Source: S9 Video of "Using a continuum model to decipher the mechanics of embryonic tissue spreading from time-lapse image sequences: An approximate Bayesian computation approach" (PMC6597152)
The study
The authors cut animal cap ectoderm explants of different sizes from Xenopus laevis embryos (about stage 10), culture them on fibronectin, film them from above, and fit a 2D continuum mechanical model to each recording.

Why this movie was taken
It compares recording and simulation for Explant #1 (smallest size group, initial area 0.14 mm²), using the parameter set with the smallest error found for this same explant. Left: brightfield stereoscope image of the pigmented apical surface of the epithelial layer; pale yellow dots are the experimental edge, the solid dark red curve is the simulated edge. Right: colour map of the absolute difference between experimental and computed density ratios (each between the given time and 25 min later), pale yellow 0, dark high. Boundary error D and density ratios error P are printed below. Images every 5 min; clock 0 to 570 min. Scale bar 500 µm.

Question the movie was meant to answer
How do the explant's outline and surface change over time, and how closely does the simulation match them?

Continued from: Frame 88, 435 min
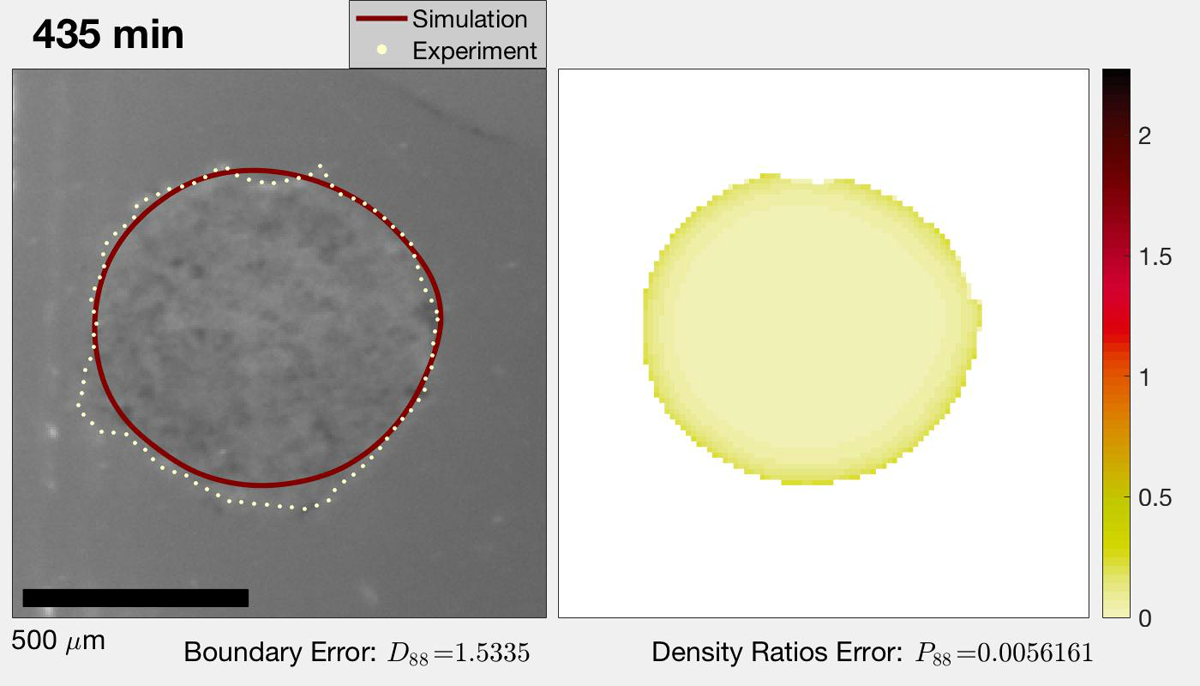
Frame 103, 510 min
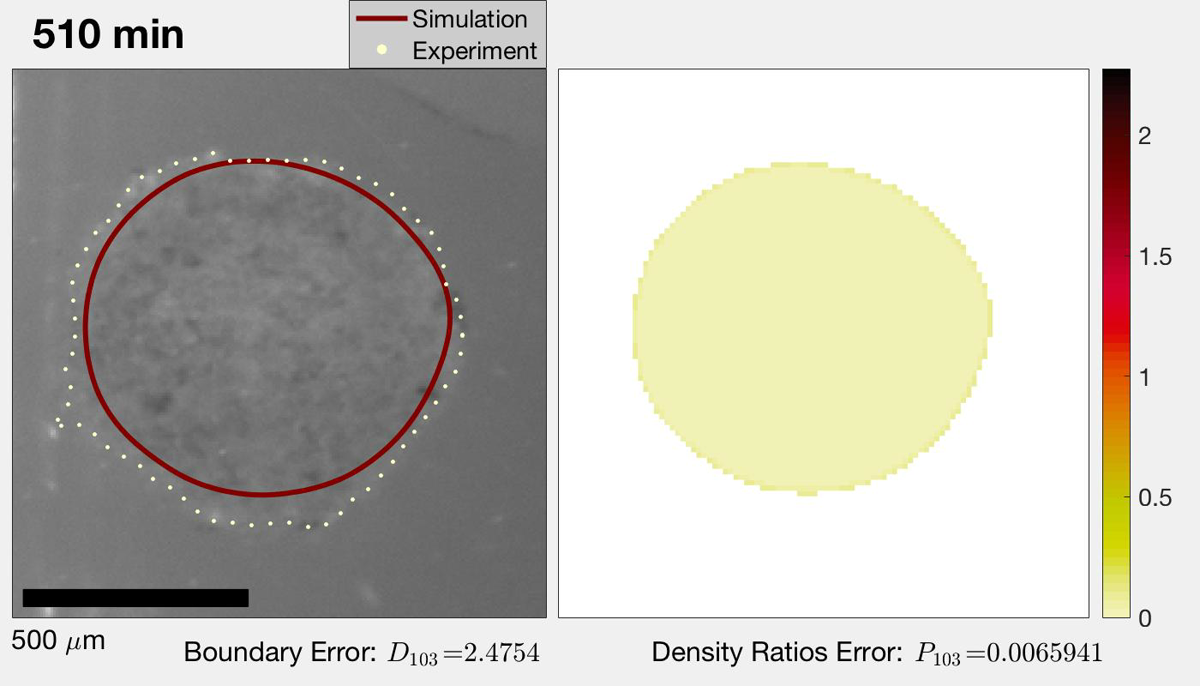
The explant keeps up its pace: its area grows roughly 25% in 75 min, and nearly the whole margin is advancing. The late starters now keep step with the early ones. The dark corner and its flanks move out about 50–60 µm, fairly steadily, and the indentation across from the early fast margin largely fills, mostly between 470 and 485 min. Marginal cells have probably gained effective grip almost everywhere, although falling internal resistance would also fit. The pigment pattern inside expands by 20–25%, as much as the outline, so the whole epithelium is sharing the stretch.

A pale rim with little pigment now extends beyond the mottled surface around most of the explant. Beside the corner, a dark pigment patch shifts about 20–25 µm while the adjacent edge advances roughly 35–40 µm, yet the corner's own pigment reaches the very margin. Deep cells may lead in places, but a strongly thinned epithelial margin remains possible.

The simulated edge gains only about 20 µm and ends up almost wholly enclosed; D climbs from 1.53 to 2.48. The density map's rim band fades between 470 and 490 min, while P still rises to 0.0066. Each comparison looks 25 min ahead, and the simulated edge slows abruptly at about 500 min, so the loss probably reflects a change in the model rather than better agreement.

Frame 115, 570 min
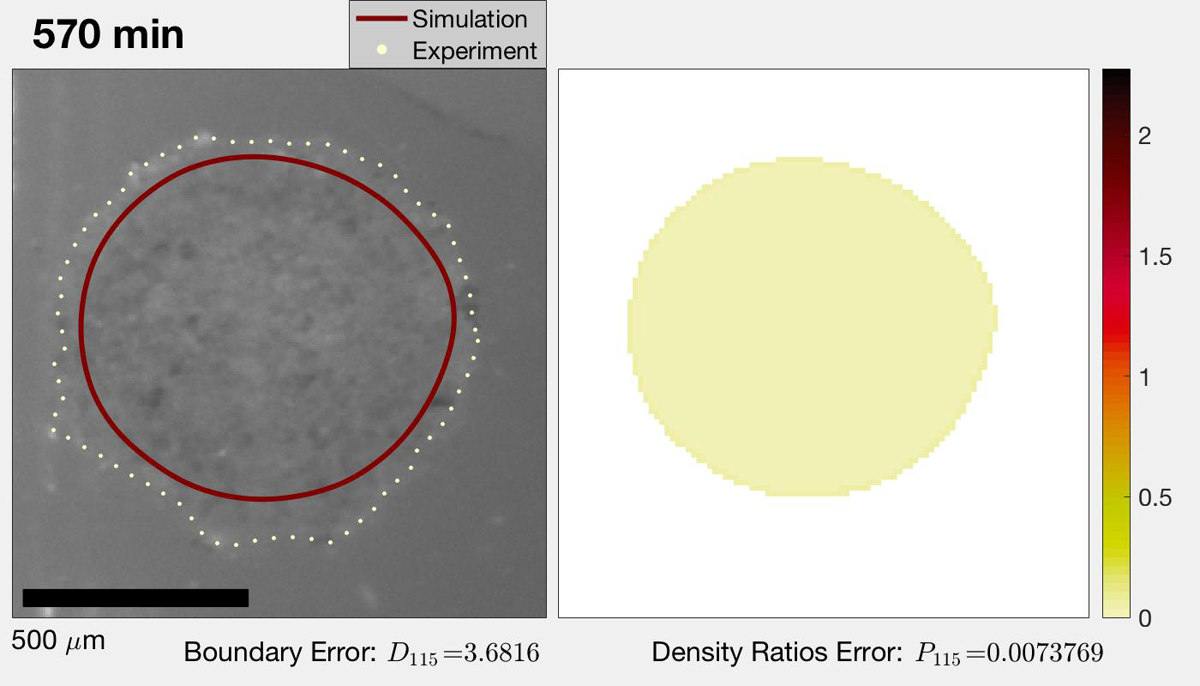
The explant is still spreading as recording ends. Its area grows roughly 16% in 60 min, reaching about 0.65 mm², nearly five times its starting size. Most margins, including the dark corner, advance about 30–40 µm. The flank between the earlier outer lobe and the early fast margin gains less in places, leaving the outline angular, probably because traction still varies locally.

The pigment pattern through the inner and middle parts of the epithelium expands by about 18% in area, as much as the outline, so stretch is spread across the sheet rather than confined to its edge. One dark patch well inside, toward the outer lobe, shifts only about 15 µm, so local differences remain. Beside the corner, a marginal pigment patch moves about 40 µm, at least as far as the edge next to it. Epithelium there is being carried along, which weakens the earlier idea of deep cells running far ahead.

The simulated edge gains only about 10 µm, half its earlier pace, and is now fully enclosed. D reaches its highest value, 3.68, rising fastest before 530 and after 550 min. P rises to just 0.0074 but ignores the uncovered rim. Fixed parameters overshoot early and undershoot late; real cells may strengthen traction or relax tissue stress over time, and part of this last gap comes from the model's own slowing.

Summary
The explant spreads when cells at its margin, probably deep cells gripping fibronectin through integrins, pull outward. Cell-cell adhesion carries that pull inward, so the pigmented epithelium stretches and is carried along. Its mottling stays unbroken to 570 min, so the sheet never visibly tears, although individual cells are not resolved. The pigment pattern inside expands throughout, to roughly 3.7 times its starting area, so stretch is shared across the sheet rather than confined to the edge.

Area grows about 30% by 75 min, unevenly around the edge, then only 10–12% per 75 min until 225 min. Spreading picks up between 225 and 265 min, as slow stretches begin to fill in. The apparent retreat at 270 min coincides with an abrupt dimming of the recording while the sheet inside keeps expanding, so it is probably mistraced. From then on the mean radius grows 30–45 µm per hour, against about 10 µm per hour in the slow phase. Lobes lead by 365 min, tissue between them catches up by 435 min, and even the dark corner is moving. By 570 min the area has grown nearly fivefold, to about 0.65 mm², and spreading has not stopped. Grip on fibronectin, or the tissue's resistance, therefore probably changes with time.

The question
The explant changes from a compact patch with one pointed corner into a broad, angular sheet with a pale rim. The simulation captures overall expansion but not its timing or local shape. Its edge starts on the real outline (0 min, D 0.29), jumps ahead within minutes, and leads most at 235 min (D 2.97). It then holds a steady pace of about 17 µm per hour while the real tissue accelerates. The two areas are equal near 375 min and the outlines match best at 390 min (D 1.29). The model lags at the apron and along much of the side opposite the corner by 435 min, slows further at about 500 min, and is fully enclosed at 570 min (D 3.68).

The movie answers clearly for the outline and only partly for the surface. P falls from 0.0165 to about 0.0055, then rises to 0.0074, but each density comparison spans only 25 min, in which the real sheet stretches by less than 10%, and it omits the uncovered rim.

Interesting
1. Spreading accelerates from about 225–280 min. Marginal cells may strengthen traction, or the tissue may relax stress by rearranging. I am confident of the acceleration, because the pigment pattern inside speeds up with the outline, but not of its cause. Traction force microscopy combined with laser cuts at early and late times would separate the two.

2. The dark corner moves about 30–35 µm in the first 75 min, then only about 25 µm more until about 325 min, after which it keeps pace with its neighbours. It may be thicker tissue, or have few well-attached deep cells. The delay is clear; the cause is a guess. Confocal sections of membrane-labelled explants, and deliberately cut corners, would test whether thickness or cutting is responsible.

3. A pale rim surrounds the mottled surface late on. Deep cells may crawl beyond the epithelium, or marginal epithelium may be strongly thinned. The outline outruns the inner pigment pattern mainly before 75 min and between about 275 and 375 min; after about 400 min the two grow at nearly the same rate, and pigment clumps sit at the margin in places. This favours a rim carried along with the sheet, but its identity remains open. Differently labelled deep and epithelial layers, imaged from the side, would decide.

